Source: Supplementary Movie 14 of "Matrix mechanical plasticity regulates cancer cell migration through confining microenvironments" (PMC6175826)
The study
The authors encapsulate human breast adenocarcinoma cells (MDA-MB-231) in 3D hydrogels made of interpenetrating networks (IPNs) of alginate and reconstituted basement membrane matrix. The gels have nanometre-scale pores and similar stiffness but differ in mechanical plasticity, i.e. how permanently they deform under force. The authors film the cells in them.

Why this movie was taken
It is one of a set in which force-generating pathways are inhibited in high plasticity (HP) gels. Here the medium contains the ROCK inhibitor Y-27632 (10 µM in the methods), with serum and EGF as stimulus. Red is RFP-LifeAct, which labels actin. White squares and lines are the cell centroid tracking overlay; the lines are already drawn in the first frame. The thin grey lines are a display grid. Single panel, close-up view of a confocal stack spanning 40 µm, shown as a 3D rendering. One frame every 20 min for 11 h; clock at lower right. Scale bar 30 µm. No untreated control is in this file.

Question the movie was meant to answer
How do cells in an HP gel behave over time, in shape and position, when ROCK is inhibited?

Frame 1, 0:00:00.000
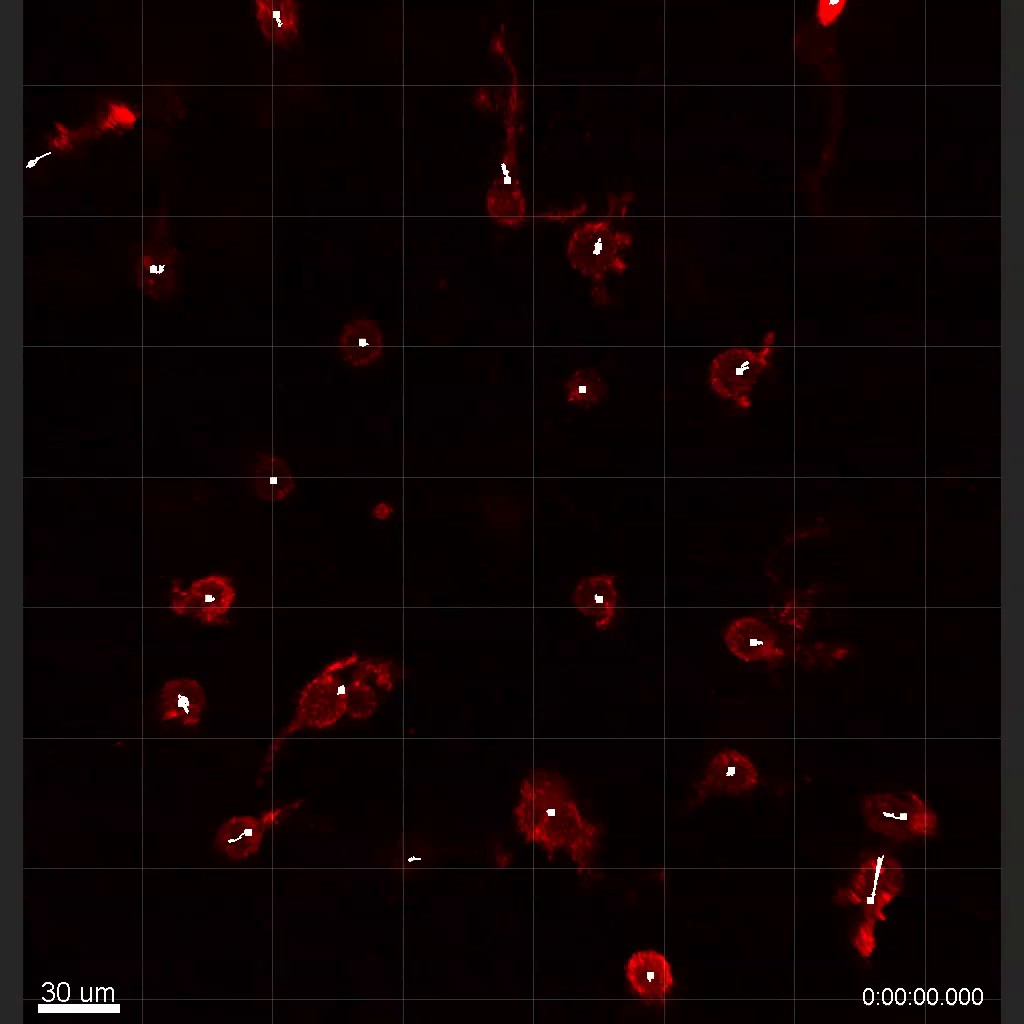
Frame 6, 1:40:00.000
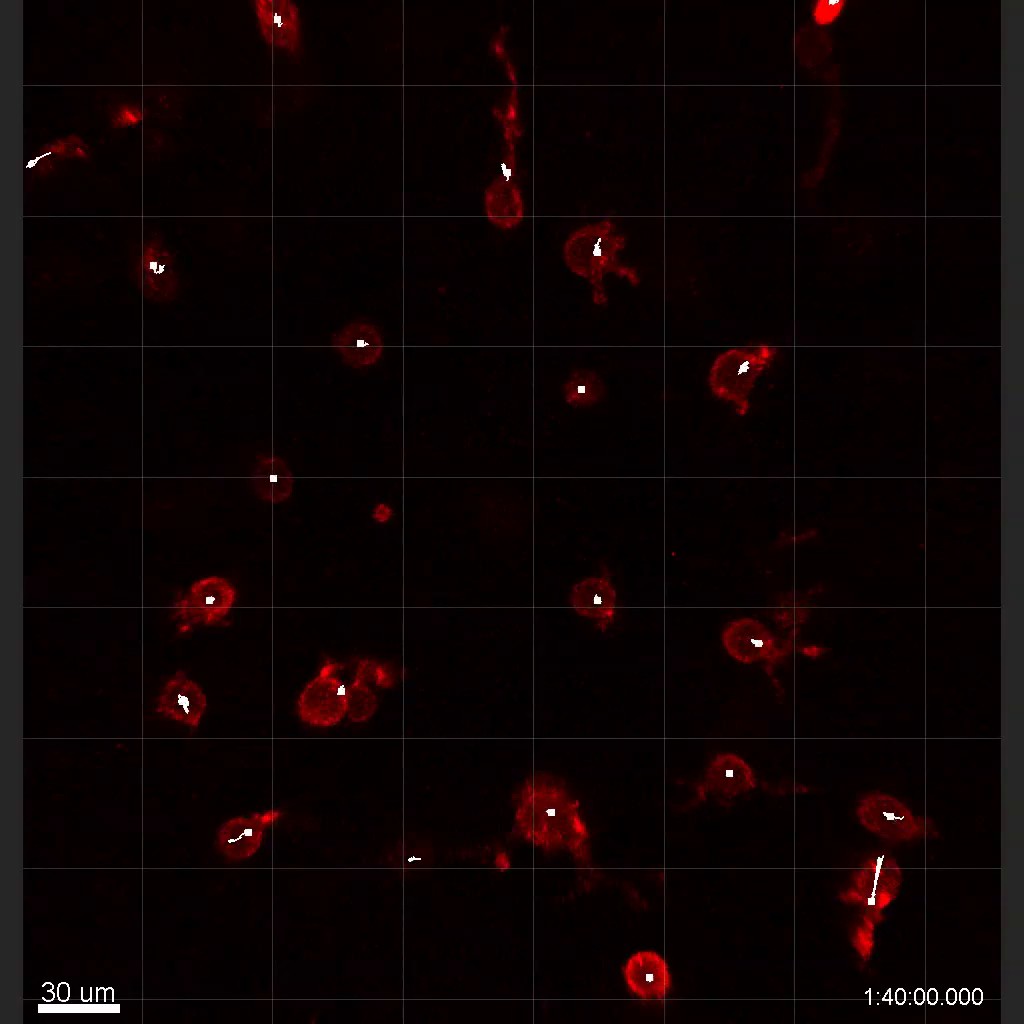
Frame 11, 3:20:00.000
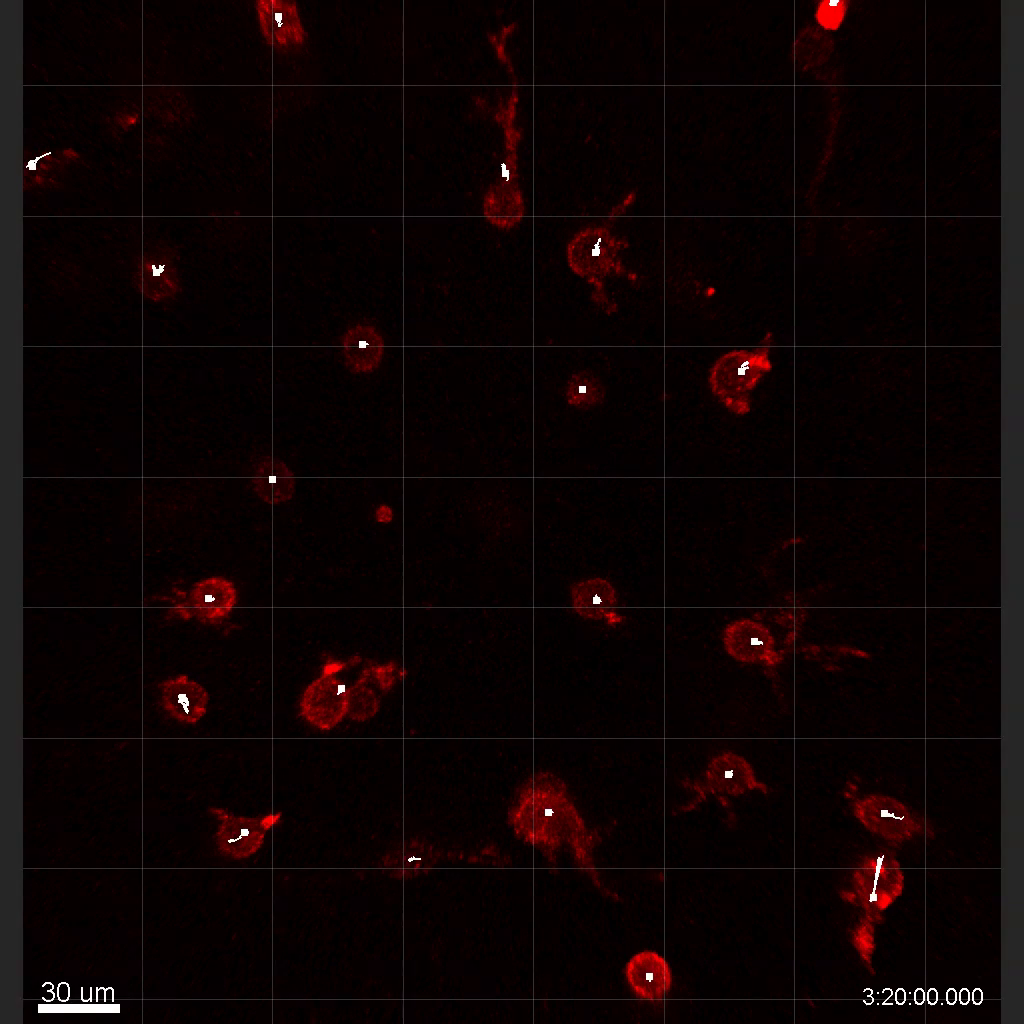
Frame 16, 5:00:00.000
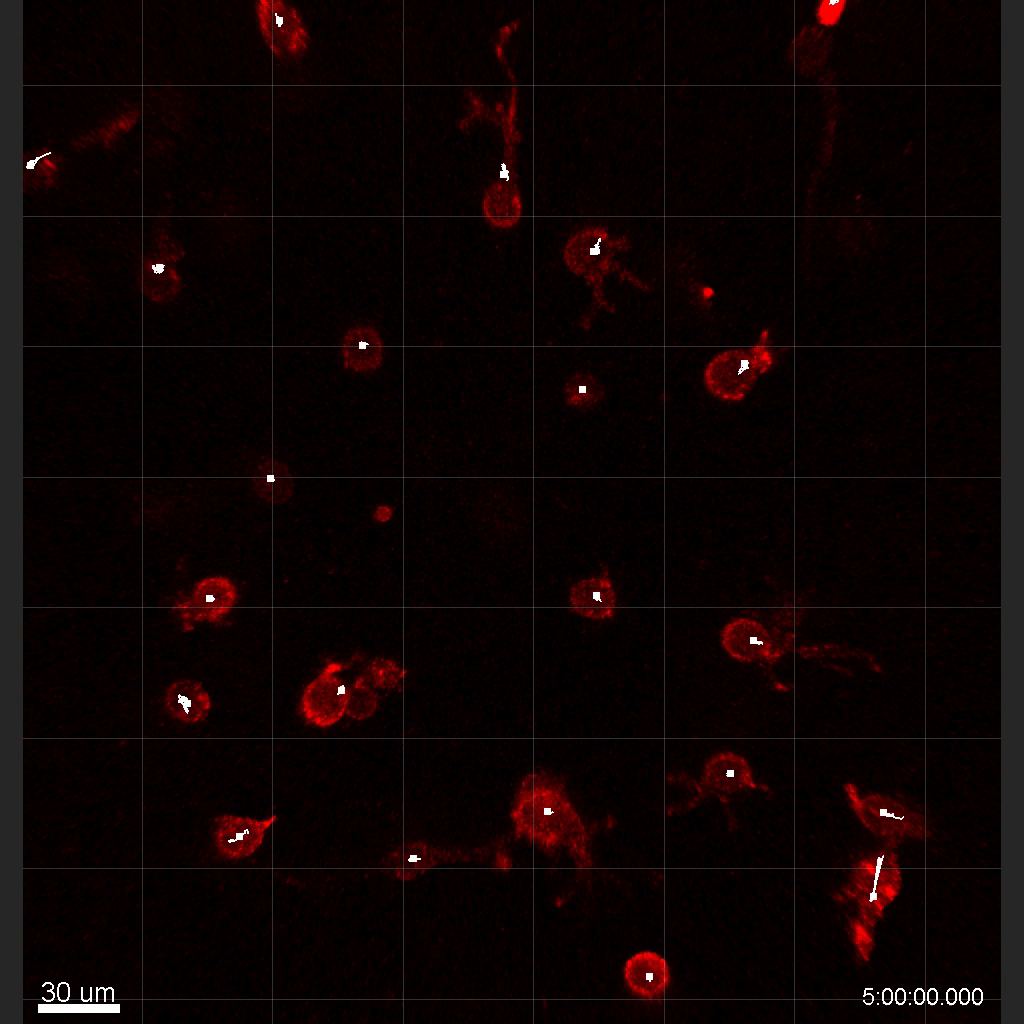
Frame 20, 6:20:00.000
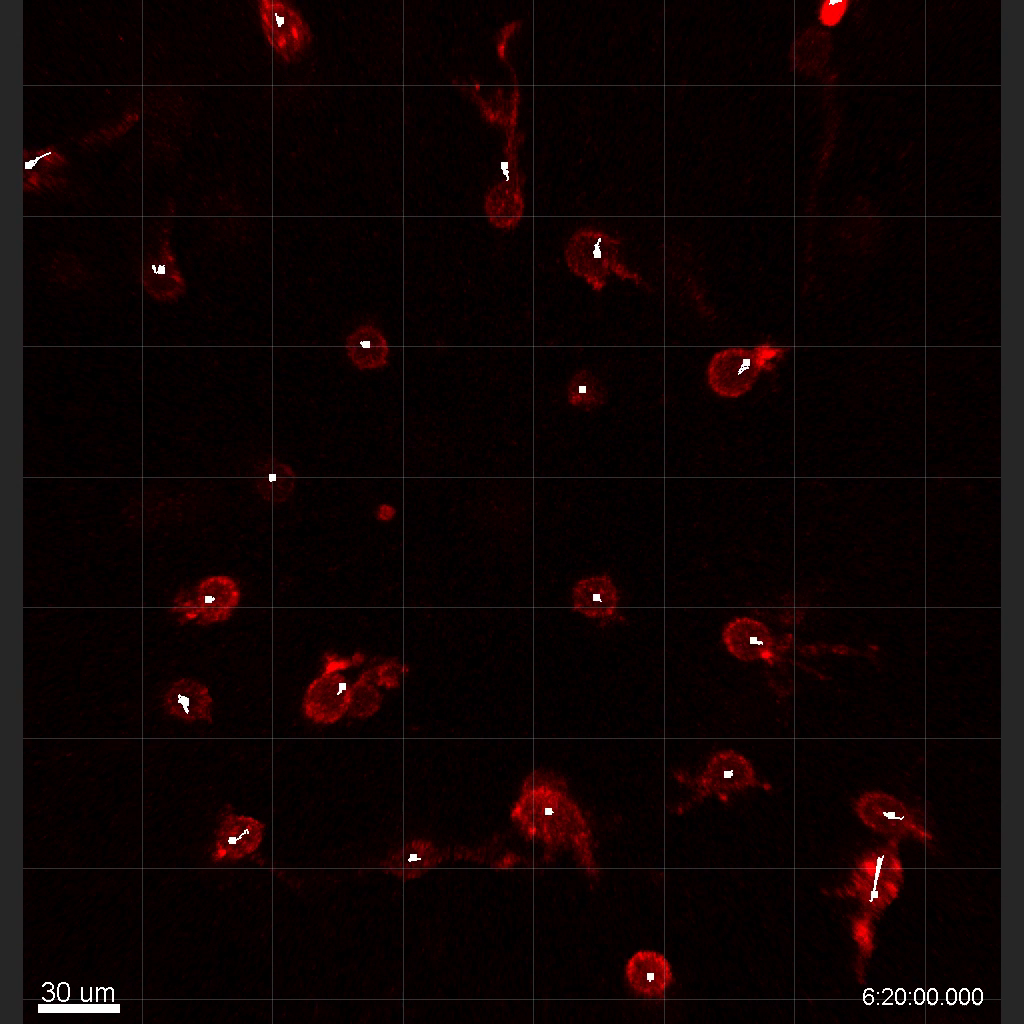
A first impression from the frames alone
One process shortens and refills repeatedly on the same line toward the same length. Seen: its LifeAct process shortens to about 20-25 µm around 1:40, 3:40, 6:00 and 8:40 and returns each time to roughly 40 µm on nearly the same line while the body stays put. The spacing is about 2-3 h. Inference: the common limit could be the end of a channel left in the plastic gel, the length of a membrane thread that actin re-enters, or a balance between actin supply and membrane tension. A slow oscillator in Rac/Rho or actin supply is also possible. Four cycles in one cell do not establish a period. The background does not predict a repeated endpoint.

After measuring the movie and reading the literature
A cell arm retracts and regrows, same path
In a gel that deforms permanently, one drug-treated cancer cell repeatedly withdraws the actin of one thin arm and sends it out again along the same line to a similar length; the source paper already plots such cycles in undrugged cells, and why the line and length repeat is untested.

What could not be tested comes first. Matrix and membrane are unlabelled, depth is lost, and no low plasticity movie was opened, so a channel beside this cell is inferred. The claim of a special common length also failed its test: surrogate series with the same persistence give peaks as well aligned in 36% of runs, and a similar maximum appears in only 1 of 9 other processes measured in three movies.

The observed behaviour itself is real, in one process of one cell. Its actin withdraws to about 22-27 µm and returns to 41-44 µm in four extended episodes. All four short states named by the first reader are present; two more were missed, and no period can be claimed. Three regrowths gain 13-17 µm within one 20-minute frame, while most withdrawals take longer, with one fast exception. Short states are brighter, yet summed actin does not fall, so actin seems to be gathered rather than lost. In a few short states faint actin remains further out.

The repeated path is the strongest part. In all six pairs of episodes the distal actin maps superimpose best with no more than 0.4 µm of sideways shift; moved by 10 pixels, the match vanishes. Among single frames from different episodes, 85 of 93 pairs agree within 1.5 µm, against 20 expected. These pairs are not independent and come from one cell.

Cycling is not special to this cell or drug. It is seen in control, Rac1-inhibited, Arp2/3-inhibited and untreated movies, while the blebbistatin processes inspected stayed nearly constant. In untreated Movie 11, two long extensions on different tracks reached similar length, so similar length need not mean re-use.

The source paper already reports oscillatory protrusions, plots lengths with sinusoidal fits, and shows densification and channels that outlast protrusions. The inhibitor figure on speeds contains no protrusion lengths. I found no length trace under Y-27632 and no superposition of paths. Of other papers opened, one reports speed oscillations that persist under Y-27632, at much shorter periods in an elastic matrix.

My reading: re-entry into an existing track is the likeliest reason for the shared line, about 65%. That the track also sets the length is only about 35%, level with a cell-set limit or chance. What remains new is a measured path superposition in one drug-treated cell, a small addition to a known behaviour.

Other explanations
1. Length limited by the cell (actin supply or membrane tension), about 30% for the length. For: summed actin does not fall as the process shortens; Movie 11 has similar reach on two tracks. Against: does not explain the shared line.
2. Irregular fluctuation whose peaks only look aligned, about 30% for the length. For: surrogates match in 36% of runs; 8 of 9 other processes show no shared maximum. Against: flat upper plateau in the kymograph. It does not explain the line.
3. Path fixed by a stable base or persistent adhesion rather than a gel channel, about 25% for the line. For: the body hardly moves. Against: the distal part also superimposes within 0.4 µm. Not separable without a matrix label.
4. Tilt in depth or focus, about 5%. For: a projection hides z. Against: other fingers do not vanish together; it would require sweeping through solid gel and back (inference).
5. A slow Rac/Rho clock: no period is shown. Cycling is seen with Rac1 or ROCK inhibited, so neither drug alone abolished it in the cells seen; drug efficacy is not measured here.

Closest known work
Nearest: PMC6175826 (opened; the source). Same cells, gel and cycling, with retained channels. Left as new: measured superposition of the path across four episodes, in one Y-27632 cell, without net lengthening.
PMC8786978 (passages read): model of invadopodia addressing protrusion-retraction frequency; cites the source for plasticity; no repeated end point in passages read.
PMC9523704 (passages read): breast cancer protrusions push in 0.2-0.5 nN steps every 30 s to 6 min; far faster, no hour-scale cycling seen in passages read.
PMC9395190 (passages read): 3T3 cells in elastic cell-derived matrix; speed oscillations persist under 10 µM Y-27632, period about 26 min against 17 in control; different measure and period.
PMC4848558 (passages read): monocytes in dense collagen get stuck under Y-27632; no repeated end point in passages read.
PMC7380942 (abstract only): Rac1/Rho oscillations drive protrusions and retractions at the front.

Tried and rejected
Periodicity: p = 0.19. Tight ceiling: not significant in this cell; the Movie 13 cell has skew p = 0.015 before correction for six processes but peak-SD p = 0.34. Ceiling in Movie 15: 0 of 4 processes; one fluctuates at variable lengths, one extends and stays out, two are short or fade. Stub thickening: width unrelated to length (rho 0.02). The flipped-image path control (0.41-0.65 between episodes) was too lenient and was replaced by the shift test. Extended-versus-short correlation (0.62 against 0.07) is dropped as evidence because short frames lack distal signal. Thresholds 30-40 lost the dim distal part. Several first-guess kymograph lines missed their process. Script failures: checks (part), 27, and 42 (no output), rerun.

